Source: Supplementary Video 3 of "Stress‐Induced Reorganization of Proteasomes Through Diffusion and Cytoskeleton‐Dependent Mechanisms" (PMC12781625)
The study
The authors tag proteasomes with fluorescent proteins by CRISPR editing in human HEK293A cells, expose the cells to alpha-synuclein aggregates or other stresses, and image where proteasomes are and how they move.

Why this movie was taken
It belongs to a set in which material is delivered into the cytosol of a live cell through a fine glass nanopipette (a -500 mV, 10 s voltage pulse expels the contents). Here the cell was pre-treated with a drug for about 10 min before alpha-synuclein aggregates were injected. The drug is most likely 5 µM Colcemid, which depolymerizes microtubules; the companion movie uses Latrunculin A, which disrupts actin filaments, and the text cites the two movies together, so the assignment is not fully certain. Green is PSMD14-eGFP, a subunit of the 19S regulatory particle of the proteasome, expressed from its own gene. Single panel, inclined-light (HILO) fluorescence imaging. The injection point and injection time are not marked in the frames shown. Frame interval and scale bar length are not stated.

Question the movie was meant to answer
In a cell with a disrupted cytoskeleton, does the proteasome distribution change after aggregates are injected, and if so, where?

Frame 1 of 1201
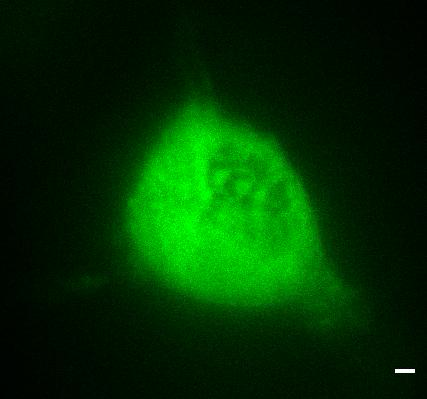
This HEK293A cell carries its proteasomes as a mostly dispersed pool, ready to meet substrate anywhere. PSMD14 is the deubiquitinase of the 19S cap: it strips ubiquitin from a captured protein as the cap's ATPases unfold it and thread it into the 20S core for degradation. Because the tagged subunit comes from its own gene, the signal reports proteasomes at native abundance, though it cannot separate 26S complexes from free caps. In other work, proteasomes move mainly by diffusion through cytosol and nucleus, and cells facing aggregates can gather them into foci or carry material along microtubules to an aggresome near the centrosome. Injecting alpha-synuclein aggregates after cytoskeletal disruption, probably of microtubules by Colcemid, asks whether proteasomes can still redistribute.

At the start, PSMD14 fills the cell body and thins into tapering extensions, with no dominant compact focus. One side is more intense, perhaps because the cell is thicker there or because the nucleus is enriched. Beside it lies a mottled region where dim pockets surround a few small brighter patches; the pockets are probably organelles or vacuoles that exclude proteasomes, or nucleoli if this is the nucleus. The compact, tapered shape fits a weakened cytoskeleton but does not prove it. Nothing yet indicates a response to aggregates, so this serves as a provisional baseline.

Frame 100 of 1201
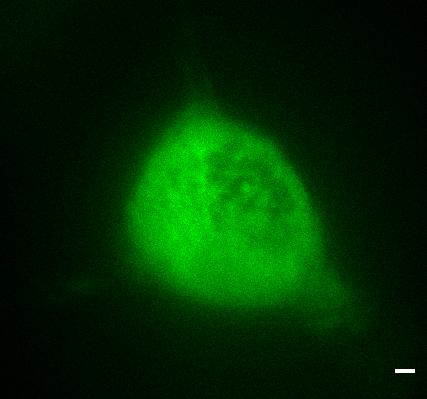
The proteasome pool is pushed aside for a moment and then closes back, which is probably the injection itself or the pipette entering. At frame 10 the mottled region shifts abruptly and small PSMD14-poor pits appear at its border with the brighter side. Between frames 22 and 25 a smooth, round void opens there, nearly two scale bars wide, with PSMD14 in its centre down to about 58% of the brighter side. It shrinks by frame 31 and has closed by about 43. In other work, nanopipettes carry solution in with the cargo, estimated at 33 fl per second (PMC11116494), so expelled fluid displacing cytosol is the likeliest cause. A vacuole or a membrane dent at the pipette tip could look similar.

The pockets then return to nearly their first arrangement, as soft, tethered structures would. They are probably membrane organelles, although PSMD14-poor bodies inside a nucleus are not excluded. The small PSMD14-rich patch among them was present before the void and is still there at frame 100, so it is not recruitment caused by it. No focus forms where the void closed. The cell dims by about a tenth, most simply by photobleaching, and its outline rounds slightly.

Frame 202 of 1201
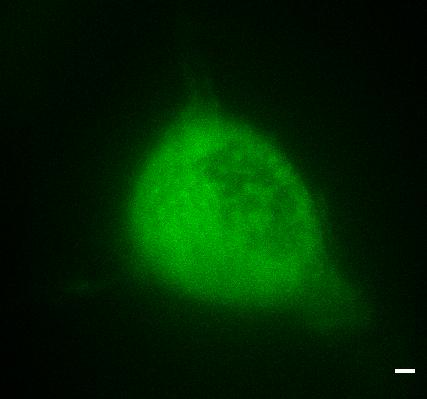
The proteasomes gather no new focus after the early void, and the organelle-rich cytoplasm is now much quieter. The PSMD14-rich patch among the pockets flickers from view to view but keeps its site and its contrast, and stays dimmer than the brighter side. Proteasomes loading onto an aggregate should make a spot brighten, so this steadiness favours a standing gap of cytosol between organelles, or a small cluster that was there before the disturbance.

The upper pockets become slightly poorer in PSMD14, from about 69% to 66% of the brighter side, while the flank below hardly changes. Organelles probably pack a little more tightly there or rise further into the illuminated layer, displacing cytosol rather than destroying proteasomes. The brighter side keeps its faint streaks, so its texture does not yet show whether it is nucleus or thick cytoplasm.

The whole body loses about a seventh of its signal, as photobleaching would predict, and it keeps its rounded form and extensions. If the void was the injection, the cell shows no local recruitment in the period just after it.

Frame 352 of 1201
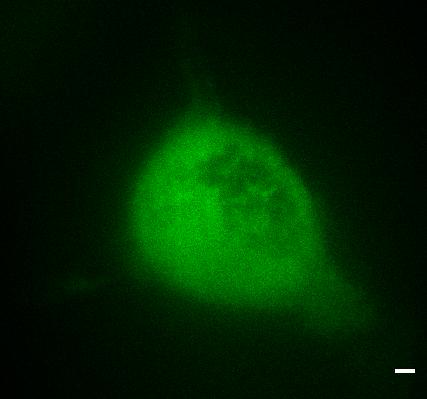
The proteasomes remain dispersed, and the organelles that exclude them now pack more tightly against the brighter side. Several scattered PSMD14-poor pockets gather into a broader, more continuous zone with a steep edge, crossed by thin PSMD14-rich strands, probably cytosol squeezed between membranes. The edge holds its place while its contents slowly rearrange, as expected if organelles press against a large, stiff body such as the nucleus.

A few faint PSMD14-rich spots appear along that edge, and one recurs at its upper corner from about frame 301. They rise only slightly above their surroundings, so they could be cytosol wedged at the border as easily as small proteasome clusters.

The upper margin of the cell begins to draw inward while the extensions stay where they were, an early sign of retraction at that end. Stable recruitment to aggregates should leave a focus that persists and brightens. None has appeared, although the early void makes it likely that injection is already over.

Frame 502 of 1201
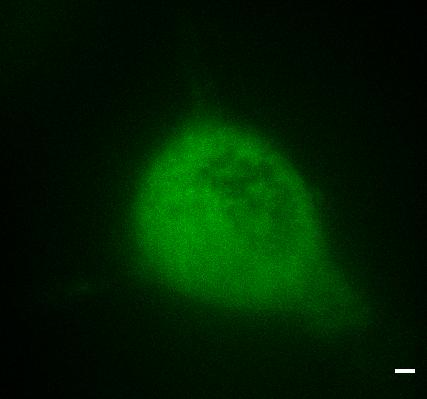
The proteasomes remain a dispersed pool, while the cell starts to pull in at its upper side. From frame 352 to 502 the upper and upper-left margins draw inward by about a quarter of a scale bar, and the extensions there do not shift sideways with them, so this looks like retraction rather than drift of the whole specimen. The lower extension holds its signal better than the body, rising from about 38% to 41% of it, which suggests that cytoplasm is thickening at that end.

The PSMD14-rich patch among the pockets strengthens near frame 436 and weakens again towards 502 without leaving its site. A cluster growing on an aggregate should keep gaining signal, so this again fits a cytosolic gap whose width or focus varies, though a small stable cluster would behave similarly.

The boundary with the brighter side becomes slanted and slightly softer. My earlier point that this edge holds its place was too strong. A nucleus could still lie there if organelles slide over it, but a fixed nuclear border is less certain. Overall signal keeps falling, which fits photobleaching.

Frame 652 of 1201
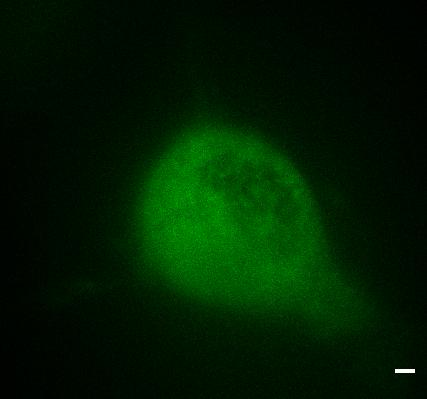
The proteasomes remain dispersed while the cell body shifts its mass toward the lower extension. The upper and left margins draw in further, leaving the upper-left edge more than half a scale bar inside its position at frame 202. The upper extension dims faster than the body, as a thinning or retracting process would. The lower extension rises from about 41% to 47% of the body's signal, so it loses proteasome signal more slowly than the rest. Cytoplasm moving or thickening there is the simplest reading, because the tag alone cannot separate more volume from more proteasomes per volume.

The PSMD14-poor zone does not spread. Its pockets exchange shape slowly within the same neighbourhood, and the flank keeps the same share of the brighter side's signal. The speck that stands out midway is the patch followed before: it varies between single views but keeps its site, without growing.

The boundary with the brighter side sharpens on its slanted course. Its persistence favours a real border between two compartments, perhaps nucleus and organelle-rich cytoplasm. A focal response to aggregates is still not evident.

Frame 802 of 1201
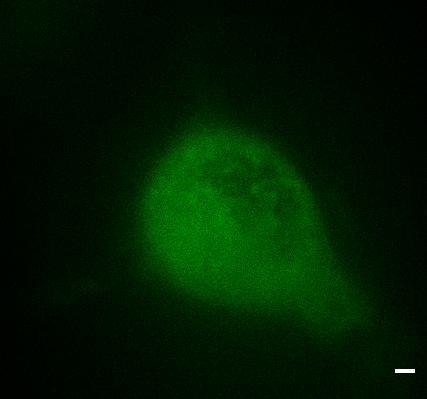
The proteasomes remain a dispersed pool, and the cell keeps settling toward its lower extension. The upper and left margins continue to move that way, now with their extensions moving alongside, so some whole-cell displacement or drift contributes. The outer edge of the lower extension stays put, as an attached foot would, and its signal climbs from about 47% to 52% of the body's. That continued relative gain supports cytoplasm filling the extension while the body bleaches.

The organelles that exclude proteasomes rearrange slowly without spreading. A patch at the upper end of their zone is clear around frame 727, fades into its surroundings in some views and is detectable again by the end, much as the central patch does. Both stay below or near the level of the surrounding pool and neither grows. Lasting gaps of cytosol in a slowly changing organelle scaffold explain this better than proteasomes accumulating on aggregates, although small stable clusters remain possible.

The slanted border and the evenly dim area below the pockets now outline an oval. The nucleus could therefore be the brighter side or this dimmer oval, and PSMD14 alone cannot say which.

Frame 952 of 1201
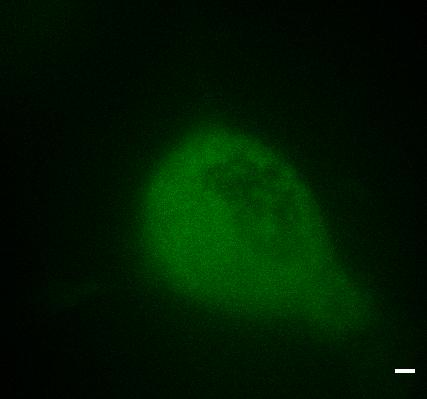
The proteasomes stay dispersed, and the lower extension keeps filling relative to the body. Its signal rises from about 52% to 60% of the body's while the upper and left margins move a little further in, so the cell is becoming more tapered toward that foot. Because the extension's own signal stays nearly level as the body fades, added cytoplasm probably offsets its bleaching.

The central PSMD14-rich patch is at its clearest between about frames 870 and 927, reaching nearly nine tenths of the brighter side's level, and then weakens markedly by 952. It never exceeds the dispersed pool. Proteasomes accumulating on an aggregate should go on gaining, so a cytosolic gap widening and narrowing is the simpler reading, though a small cluster leaving focus remains possible.

In other cells, proteasomes diffuse through cytoplasm and nucleus (PMC8961600), so they would refill such gaps without cytoskeletal transport, and the changing pattern then tracks the organelles. These keep the same neighbourhood beside the slanted border and change slowly. Recruitment to aggregates is still not evident.

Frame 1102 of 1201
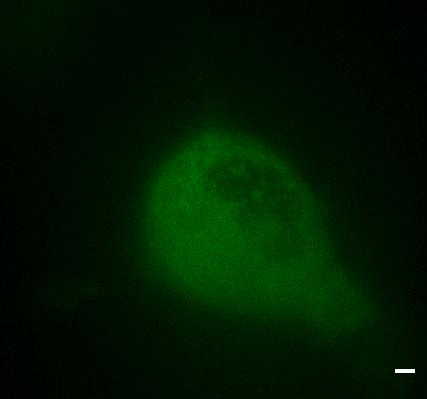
The proteasomes remain dispersed, and the small PSMD14-rich patch among the organelles is still at its familiar site. It is faint just after frame 952, recovers by about 1000 and then holds through 1102, as a feature that has been present since the first frame rather than a new arrival. A neighbour beside it is clear at about 1000 and 1077 but weaker in other views. The patch reaches only about four fifths of the brighter side's level and does not brighten, so a standing gap of cytosol among the organelles fits best. A small long-lived proteasome cluster is possible, but one formed by the injected aggregates should have appeared after the early void.

The upper and left margins have almost stopped moving in. The lower extension nevertheless keeps filling, from about 60% to 65% of the body's signal, and bulges slightly at its edge. Retraction of the far side and filling of the foot are therefore not strictly locked together.

Around the patch, the pockets shift slowly beside the same slanted border, and the brighter side stays mottled without a dominant focus. Large-scale recruitment is not evident.

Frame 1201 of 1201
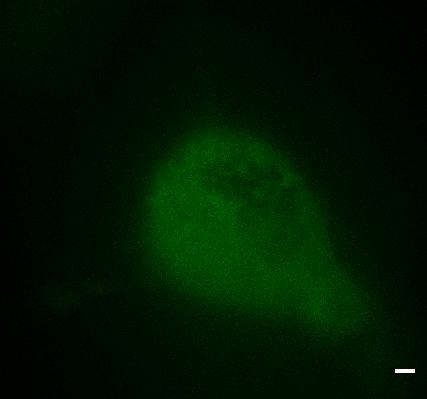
The proteasomes end the movie still dispersed, with the clearest gain in the lower extension. At its base, signal climbs steadily from about 73% of the body's at frame 1102 to 79% at 1150 and 85% just before the end, and rises slightly even in absolute terms while the body fades. The patch at 1185 and 1201 is therefore the visible end of a gradual change. It reaches the same level as the adjoining flank of the body, as expected if bulk cytoplasm fills or folds into the extension. A proteasome-rich deposit could look similar, since no volume marker is present.

The central patch among the organelles keeps its site, weakens, and is hard to see in the noisier last frame. It never became a growing focus.

Across the movie, the early void near frame 25 is the best candidate for the injection, and no bright proteasome focus follows it. That would fit recruitment needing an intact cytoskeleton, probably microtubules here, but failed delivery of aggregates or a weak response would look the same, so this movie alone cannot show it.

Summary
Proteasomes reach substrates largely by diffusion. In other work, cells facing aggregates can also gather them into foci, or use microtubules to bring aggregates to the centrosome. In this drug-treated cell, the main abrupt event comes early. The interior shifts at frame 10, and a round PSMD14-poor void nearly two scale bars wide opens between frames 22 and 25, then closes by about 43. Fluid expelled from the nanopipette probably displaced cytosol there. PSMD14 otherwise stays dispersed to frame 1201. The pockets that exclude it, probably membrane organelles, pack somewhat more tightly by 352 and then change shape slowly in one neighbourhood. A small PSMD14-rich patch among them is present at frame 1, before the void, and keeps its site almost to the end without growing. The body falls to about a third of its starting signal, most simply by photobleaching.

The cell also changes shape. From about 202 the upper and left margins draw inward, slowing by about 952, while the lower extension fills: its signal rises from a third of the body's to about three quarters. After about 502 the other extensions move with the body, so some drift may contribute, but the lower extension's outer edge stays put.

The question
This movie answers only partly. No bright or growing proteasome focus appears in the imaged plane after the probable injection near frame 25. The same measurement finds foci readily in Supplementary Video 1 of this set, where they emerge from about frame 500 and become far more contrasted, so comparable foci would have been detected here. The distribution does change at the lower extension, gradually and diffusely, which suggests cytoplasm rather than aggregate-bound proteasomes. The void shows that something displaced the cytosol, but without an aggregate label it does not prove aggregates were delivered. The result fits recruitment needing the disrupted cytoskeleton. Against a simple version of that idea, stress-induced proteasome foci in other cells did not appear to depend on cytoskeletal transport (PMC9062979). Failed delivery, a weak response or clusters out of focus would look similar. Drug-treated, buffer-injected cells and repeat injections with labelled aggregates are needed.

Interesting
First, the void heals within about 20 frames and the pockets return to nearly their earlier arrangement. Proteasomes evidently refill the space, and the structures behave as if elastically tethered even in a drug-treated cell. Injected fluid is my leading explanation; a vacuole or a membrane dent is possible. A dye in the pipette and the recorded pulse time would decide.

Second, the lower extension fills while the opposite margins draw in. Unbalanced contractility could drive this; in other cells, microtubule loss releases GEF-H1, which activates RhoA (PMC7399486). The relative change is clear, the cause uncertain. A cytosolic volume marker would separate thickening from proteasome enrichment, and a ROCK inhibitor would test contractility.

Third, the central patch persists from before the void, at no more than the brightness of the surrounding pool. I lean toward a stable cytosolic gap among organelles, with a small pre-existing proteasome cluster as the alternative. The nucleus could be the brighter side or the dim oval beside it. DNA and organelle markers, a tagged 20S subunit and an inert cytosolic marker would settle both points.

